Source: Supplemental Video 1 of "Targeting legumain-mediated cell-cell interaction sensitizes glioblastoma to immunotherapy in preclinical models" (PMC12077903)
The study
The authors examine legumain (LGMN), a protease made by tumour-associated macrophages, and test what it does in macrophages and in glioblastoma cells, using inhibitors, shRNA knockdown, recombinant protein and mouse tumour models.

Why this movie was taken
It belongs to a set of live-imaging recordings of macrophages with or without an LGMN inhibitor (C11, 1 µmol/L, or RR-11a, 20 nmol/L). From the order of the videos, this one should show Raw264.7 mouse macrophages from the C11 experiment, probably the untreated control of a pair with Video 2; no label in the frames confirms the cell type or treatment. Cells were in 96-well plates in an Incucyte imager, one image every 15 min for about 24 h (91 frames here). It is a single grey panel. TrackMate, a single-cell tracking program, was used to reconstruct the tracks; coloured circles and lines are overlaid on the image. The colour code is not explained. No clock or scale bar is visible.

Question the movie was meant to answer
How do individual macrophages move over time in this condition, and how fast, for comparison with the paired condition?

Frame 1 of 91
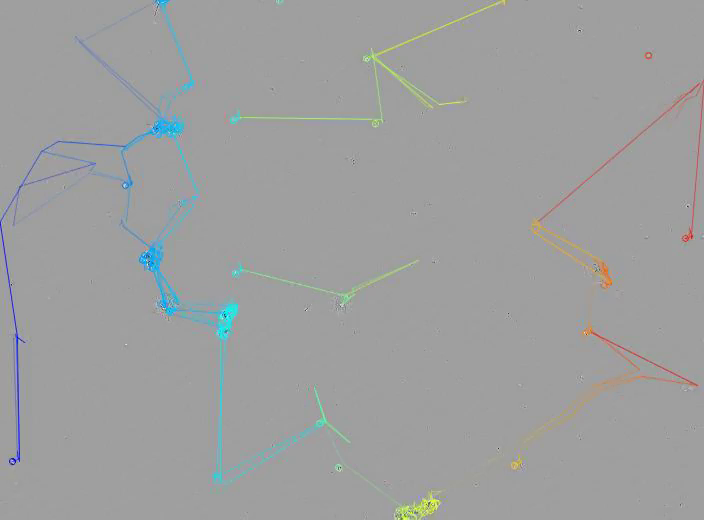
The system is probably a sparse culture of Raw264.7 mouse macrophages crawling on plastic. Macrophages generally move by pushing out actin-rich protrusions, gripping the surface through integrins and pulling the rear forward with myosin. Without an imposed gradient they tend to wander, pause and turn. Legumain is an asparagine-specific protease, mostly lysosomal but also secreted. Comparing this well, probably the untreated control, with its C11-treated partner asks whether legumain activity affects that motility.

At this first time point, the cells show no movement yet, because one image cannot reveal it. Possible cells appear as small grainy patches, some isolated and some beneath dense piles of tracking circles. Those piles could be clumped macrophages, or cells staying in one place and being detected repeatedly. Cell shape, protrusions and polarity cannot be resolved, so I cannot say how active the cells are.

Long paths are already drawn, so they are not movement observed up to now; they probably include links from later frames. Many are straight, sharply angled and branched, running between separate patches. Some may follow real migration, and branches could mark division, but the long jumps may equally join different cells or debris. Speeds taken from them need checking against cells that can be followed.

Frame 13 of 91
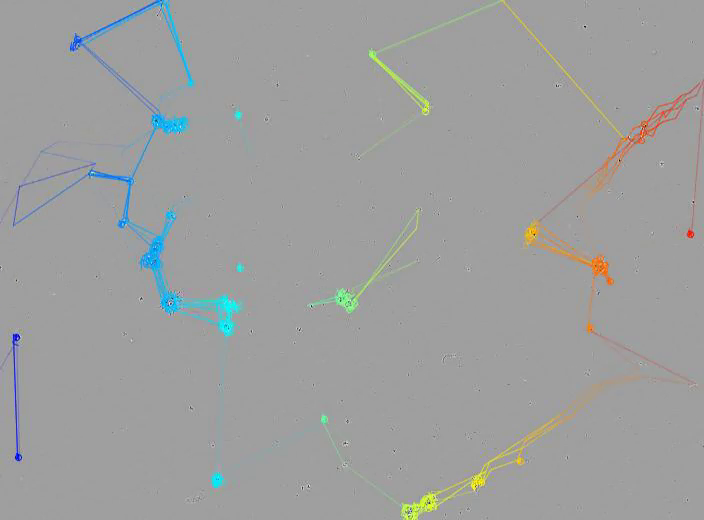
Over these 3 hours most of the presumed macrophages stay put: the main patches keep their positions, and the detections on them shuffle only within about a patch width. They are probably firmly attached, perhaps clumped, extending and retracting locally without sustained polarity.

Two objects behave differently. One enters near the upper right edge and advances inward stepwise. Another is first detected well inside the field, about 1.25 hours in, and covers over a quarter of the field width in the next 1.5 hours, slowing only at the end and halting short of the patch at the bottom. Their position-by-position progress fits real transport better than the jumps elsewhere. They could be polarised, crawling macrophages, but the second moves at nearly 0.2 field widths per hour and appears abruptly between two images, so a floating or loosely attached cell that drifts and settles is a serious alternative. Several parallel strands may be companions or repeated detections of one body.

Detections reach these paths after they were drawn, supporting the earlier reading that tracks include future links. Long hops between scattered spots, with changing specks nearby, probably include false links that would inflate speed.

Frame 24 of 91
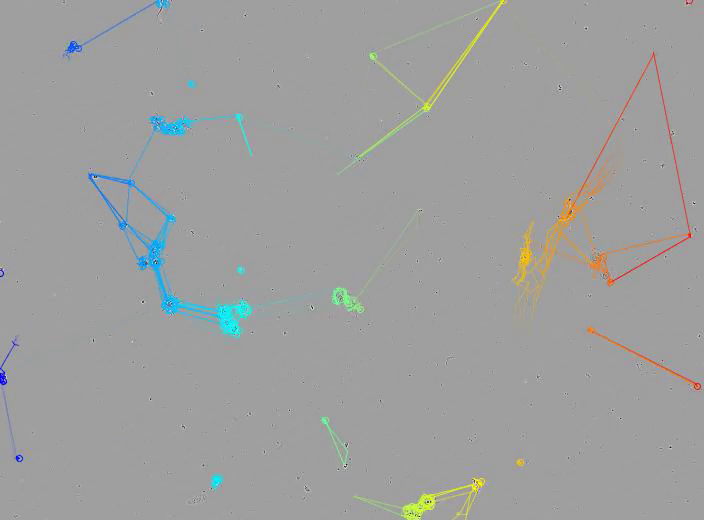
The presumed macrophages now differ more clearly in motile state. The one that entered from the upper right keeps moving inward and down in small steps, covering about 0.15 of the field width in 2.75 hours, which fits sustained front-to-rear polarity. Its parallel detections advance together over one curved cluster of contrast, so they are more likely repeated detections of one body than separate cells, though a small group remains possible.

The patch ahead of it, still for most of the interval, begins shifting downward toward the end, while its neighbour holds its place. The earlier fast mover stays where it stopped, a few cell-patch widths short of the bottom patch, as its path fades. Separate starts and stops, with neighbours fixed, argue against whole-field drift and favour crawling in which cells switch between running and pausing; what triggers the switch cannot be seen.

The long straight links still join stationary spots, with no body visibly travelling along them.

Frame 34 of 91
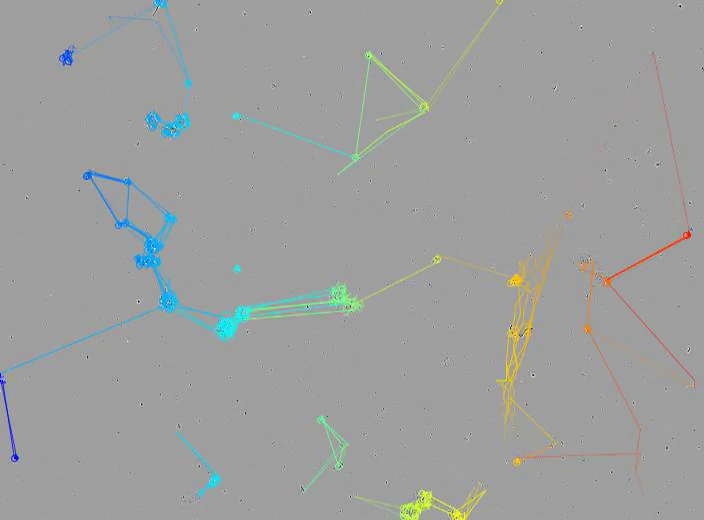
The persistent macrophage keeps crawling while most neighbours hold station. It covers nearly a fifth of the field width in 2.5 hours at a nearly constant pace, about a third faster than before, so its polarity has now lasted many hours. Its contrast forms a crescent with the convex side leading and detections along the arc. This strengthens the single-body reading and may mark a broad lamellipodium, probably driven by Arp2/3-branched actin, although the cell outline remains unresolved.

The patch ahead creeps downward by a further 3% or so of the field width during the first 1.5 hours. The runner draws level with it around the middle of the interval, passes close beside it without stopping, and leaves it behind; the patch then stays put. Any contact was too brief or weak to hold the runner.

The early fast mover near the bottom restarts. After more than 3 hours at rest it moves about 5% of the field width toward the lower edge within roughly an hour, then settles again at a pace close to the runner's, so its first halt was a pause.

Tracks branch where runner and neighbour pass, so identities may have been swapped. The grainy neighbour toward the right edge remains visible while losing most of its detections, so stationary cells may be undercounted.

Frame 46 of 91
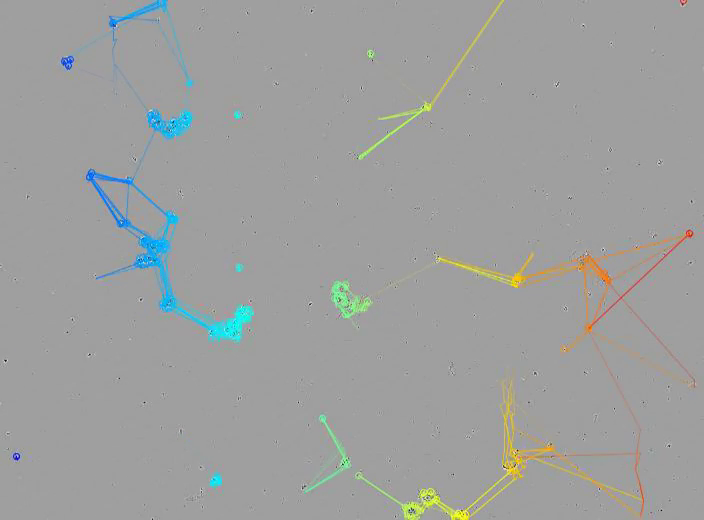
The persistent macrophage stays polarised but no longer holds a steady pace. It covers about a fifth of the field width in 3 hours, still heading downward. It slows to roughly half speed early on, while its leading arc narrows and tilts, then speeds up as a crescent reforms. This probably reflects partial collapse and rebuilding of the front without loss of the polarity axis. By the end it has reached a stationary patch, and their detections overlap. Whether they touch, or whether it will stop there, is unclear.

A sparsely detected object near the right edge advances downward for about an hour, somewhat faster, then is lost near the bottom. It could be another crawling cell, but the shared heading keeps local drift of loosely attached bodies possible despite the fixed neighbours.

The other patches shuffle in place. Parallel links between two central patches fade without either patch having travelled, supporting the reading that these are false links.

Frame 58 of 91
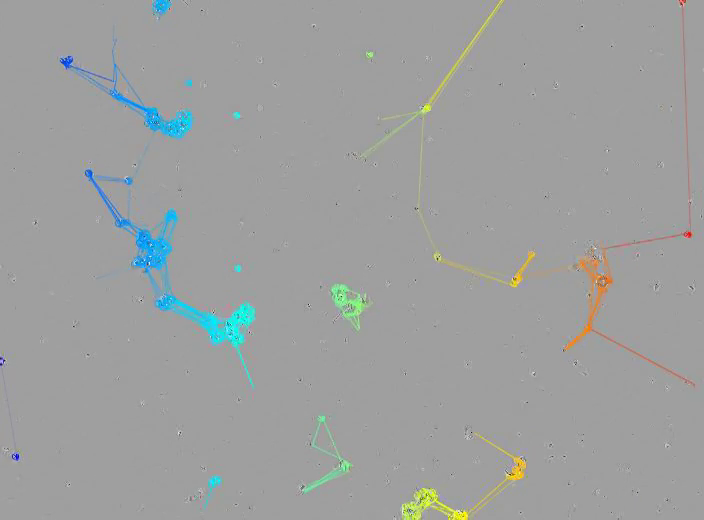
The last runner has stopped, so this field of presumed macrophages is now without long-distance movement. The persistent cell does not leave the patch it had reached: its trail fades over about the first 1.5 hours, and the remaining detections stay as one small arc at that patch. This settles the earlier question of whether it would stop there. Its convex crescent of contrast survives the arrest on the side that had been leading, so the arc cannot be read simply as an advancing lamellipodium; the cell may keep a spread edge that no longer pulls it forward. Merged detections could also hide which body is which. It stopped against a resident patch, yet it passed an earlier neighbour without pausing, so proximity alone is not enough to stop it.

Elsewhere the anchored groups begin to enlarge. The central group's detected footprint grows by roughly 40% and the left-hand group's by about 15%, without either travelling. Spreading, division and fuller detection could all contribute. In the right-hand group, a small grainy body becomes distinct beside the upper one, which could be a daughter cell or a neighbour loosening its contact.

No division can be resolved. New long links along both side edges appear without a visible body crossing between their ends, so they should not count as migration.

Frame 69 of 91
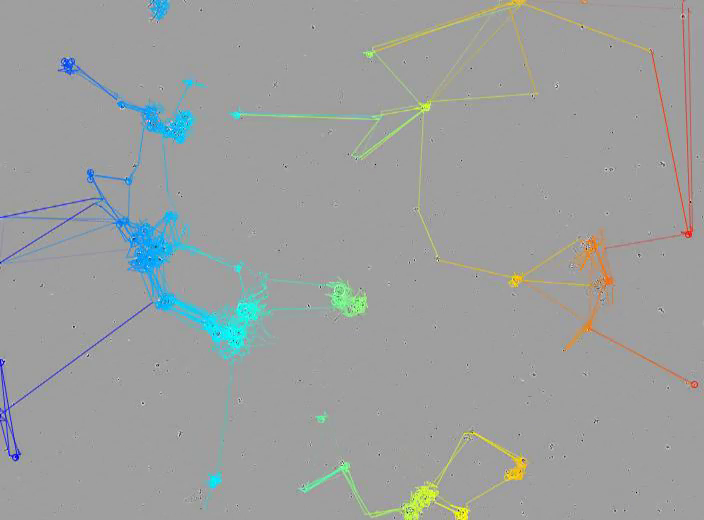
The presumed macrophages spend these 2.75 hours without a new runner, but their groups loosen and enlarge. In the right-hand group the two main grainy bodies move apart, their gap widening from about 4% to 6% of the field width, the upper one going up and the lower one down. Because the unlabelled image shows this directly, it is real displacement of slow cells and not a tracking effect. The left and central groups extend their margins by a small fraction of their width, and a few detections appear at the upper edge to the right of centre, probably cells entering from outside the field.

The patch where the last runner settled keeps its small arc, so the cell has not visibly repolarised; its arrest is now a long stop.

Fine, curling strands fade in around the left, central and right-hand patches during the second half. Because tracks show links ahead of time, the longer strands may preview cells exploring outward. Their near-simultaneous appearance at several patches could instead mean a shared shift in position, so they are not yet evidence of activation.

New straight links now bridge separate patches with no body crossing, and would falsely raise speed in this quiet period.

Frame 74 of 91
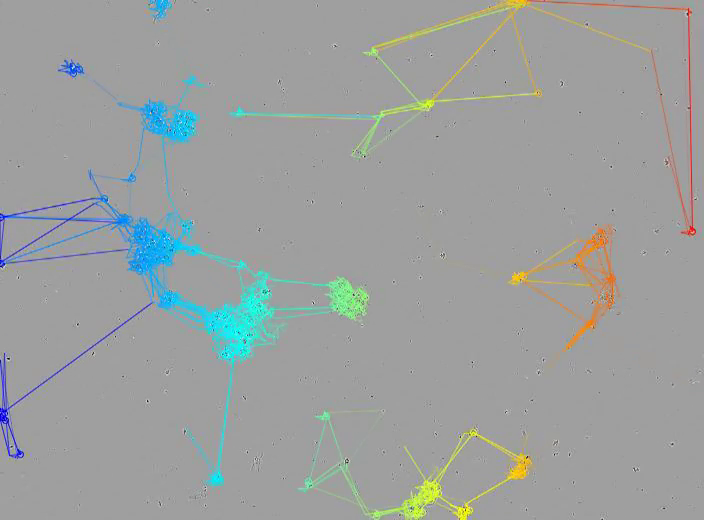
The presumed macrophages' central group enlarges quickly over these 1.25 hours: its densely detected footprint grows by more than half, reaching farther up its upper arm and down its lower margin, while its left side holds. This partly supports the idea that the longer strands previewed outward movement. Growth this fast cannot come from division alone, so spreading, separation of piled cells or fuller detection must contribute. The neighbour to its right fills in without leaving its place, the two main bodies of the right-hand group move farther apart, and the stopped runner has not visibly restarted.

Midway, every body in the field steps sideways by about 1% of the field width for one image and then returns. This is a plate or registration shift, and it would add two false steps to each track.

An untracked grainy body may cross the field: similar patches appear for one image each, beside the left-hand group, below it, then farther down toward the centre. If they are one object, it covers up to about a quarter of the field width in 15 minutes, much faster than the earlier runners, which suggests a floating cell or debris rather than crawling.

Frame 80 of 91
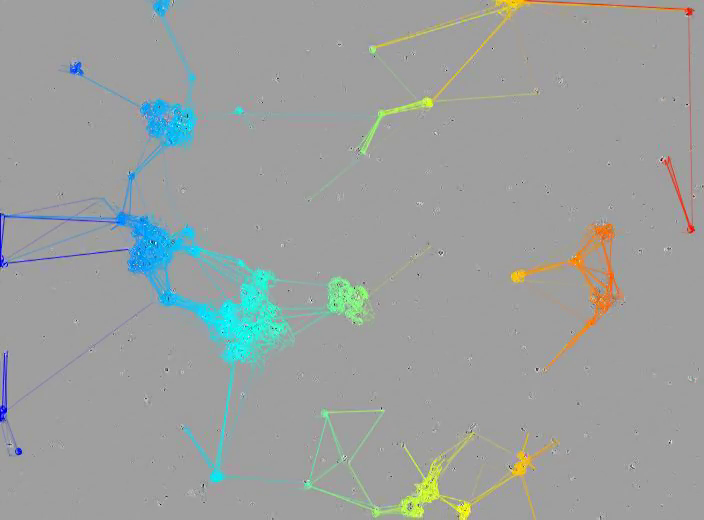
The presumed macrophages in the central group keep spreading locally without travelling. Over these 1.5 hours their detections fill the lower right margin, where fine strands had been drawn, pushing the right edge outward by about a fifth of the group's width while the opposite side holds. This one-sided, gradual filling strengthens the reading that the longer strands previewed real outward shifts, probably protrusion and loosening of cell contacts. Division could also enlarge such a clump, but no dividing cell is resolved, and more detections need not mean more cells.

Other groups do the same. The bottom group sends a narrow arm upward by about 2% of the field width, with strands drawn ahead of it, and the cluster at the upper edge grows into the field. In the upper left, detections close the gap between two neighbouring lobes, so those cells may have come into contact. The stopped runner's patch is more sparsely detected and gains radiating strands, yet no body leaves it, so renewed migration is not established.

Several isolated detections last only one image, which fits floating material or tracking noise better than crawling cells.

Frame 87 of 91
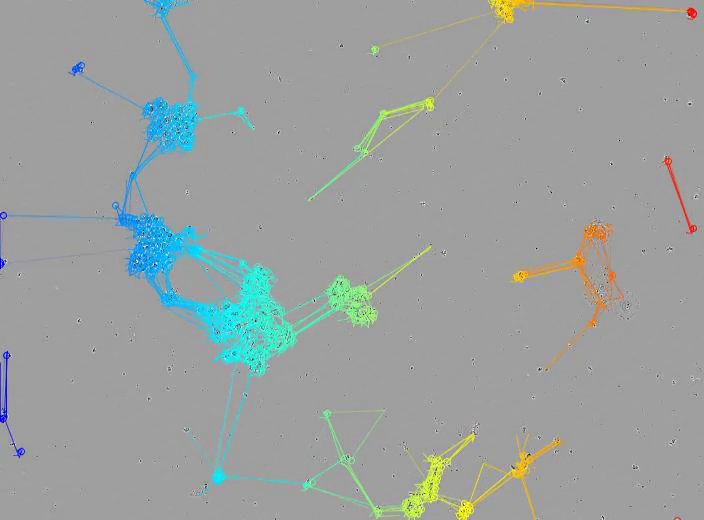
The presumed macrophages in the central group are still spreading slowly as a cohort. Over these 1.75 hours its footprint grows by about a quarter as detections fill much of the strand-only fringe along its right and lower margins, while its upper arm stays anchored. The neighbour to its right opens into more distinct lobes, with its lower lobe edging outward by a fraction of the patch width. The bottom group's arm extends farther upward to form a narrow column, and the upper-edge cluster nearly doubles its visible area. Gradual filling at several separate margins favours real spreading, probably by lamellipodial protrusion with cells loosening from one another, over brief flicker. Proliferation could add to it, but no division is resolved.

The stopped runner's patch remains in place despite its radiating strands, so those strands did not foretell renewed migration here.

In the right-hand group a rounded, ring-like body emerges beside the lower body and edges away from it. It is almost untracked, perhaps a cell rounding up and loosening. The group loses detections while its grainy bodies remain, again showing that tracking can miss cells that have not left. Long links to the left edge fade, and isolated spots appear at the ends of other links, with no body crossing between them.

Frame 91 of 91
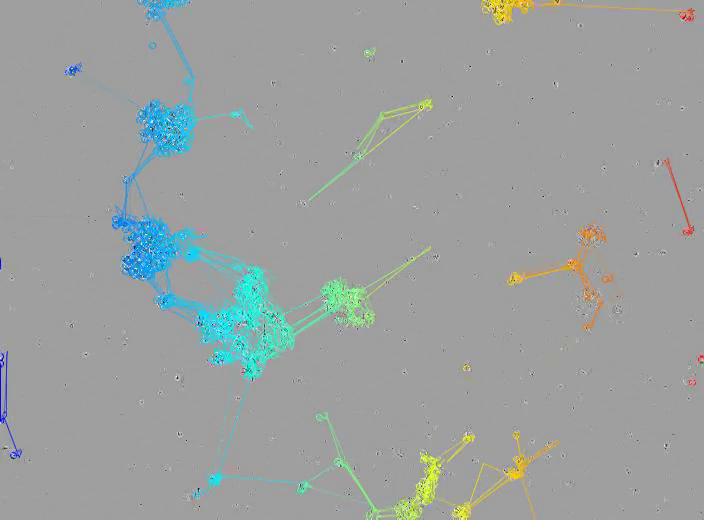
The presumed macrophages end the recording attached and almost stationary. Over this last hour the central group shows no further net spreading. Its drawn tracks thin out in the middle while its margins hold, probably because no future links remain to draw. The stopped runner's patch stays put, and no new runner or resolved division appears.

In the final image, isolated spots and clustered cells all step the same way by a little under 1% of the field width, away from their drawn paths. Such coordination across separate bodies fits a plate or registration shift, not crawling; similar field-wide jumps occurred earlier, and each adds a false step to every track. In the right-hand group, the rounded grainy body beside the lower one remains visible but largely untracked.

Over the 22.5 hours, motility looks uneven: most cells settle in groups that enlarge around fixed positions, and a few ran and then stopped. The central group's footprint ends nearly ten times its starting size, and the left-hand one about three times. Comparison with the paired well should therefore weigh how many cells run and for how long, as well as speed, after excluding false links and field shifts and allowing for group growth.

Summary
The presumed Raw264.7 macrophages mostly stayed attached, while a few crawled and then stopped. Macrophages generally crawl by actin protrusion, integrin grip and myosin-driven retraction; none of these is labelled here. During the first 3 h, one object appeared inside the field and crossed over a quarter of its width in 1.5 h. It paused more than 3 h short of the bottom patch, then moved another 5% and settled. Another entered at the upper right and kept its downward heading until about 11 h, often as a convex-forward crescent. It slowed, recovered, passed one neighbour and settled against another, where it remained.

From about 14 h, long-distance crawling was largely absent, but the left, central and upper-edge groups enlarged, the bottom group extended an arm, and cells of the right-hand group moved apart. The central footprint grew nearly tenfold overall and almost fourfold in the 7 h after frame 58. That late growth is too fast for division alone, so spreading, recruitment and denser detection must contribute. The left group's threefold growth could be mostly proliferation. The recording ends at 22.5 h by frame count.

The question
Partly answered. Individual behaviour is uneven: most objects shuffle in place, and few travel. The best-followed runner (frames 13–46, passing beside neighbours around frames 28–31) covered roughly 0.05–0.08 field widths per hour, with a slower spell. The early object reached about 0.19 before its pause, but floating or loose attachment is possible. Frame 58 shows the later runner settled; frames 80 and 91 show groups expanding around fixed positions.

A reliable population speed is not available: there is no scale bar, many links join stationary spots, several detections can share one body, and the whole field jumps by up to about 1% of its width. Identity and treatment are unconfirmed. Groups also enlarge around fixed positions in Videos 2 and 3, so this is not special to this well, and one field each cannot show an effect of C11.

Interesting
1. Enlarging groups remain anchored while many isolated spots stay small (frames 1, 58, 80, 91). This could mean clonal growth, or growth and spreading favoured by neighbours; the lone spots may be debris. I am confident of the expansion, unsure of its cause. It matters because legumain knockdown reduced both growth and transwell migration of Raw264.7 cells (PMC6930372), so an inhibitor could change crowding as well as motility. A nuclear reporter plus EdU would separate division from spreading and recruitment.

2. The persistent runner stopped against a resident patch after passing another neighbour (around frames 24–34), whereas the early mover paused in open space and later restarted. Stopping may depend on adhesion or secreted cues, but contact is not required. With two cases, confidence is low. Sparse labelled cells, mapped stop positions and randomised controls could test it, followed by integrin blockade.

3. The runner's leading arc narrowed and reformed while its heading persisted (frames 34–46), and the arc stayed after it stopped (frame 58). A spread edge may therefore be separable from forward movement. Confidence is low to moderate because the outline is unresolved. Faster, higher-magnification imaging with LifeAct and a Rac activity sensor, with and without Arp2/3 inhibition, could test this.

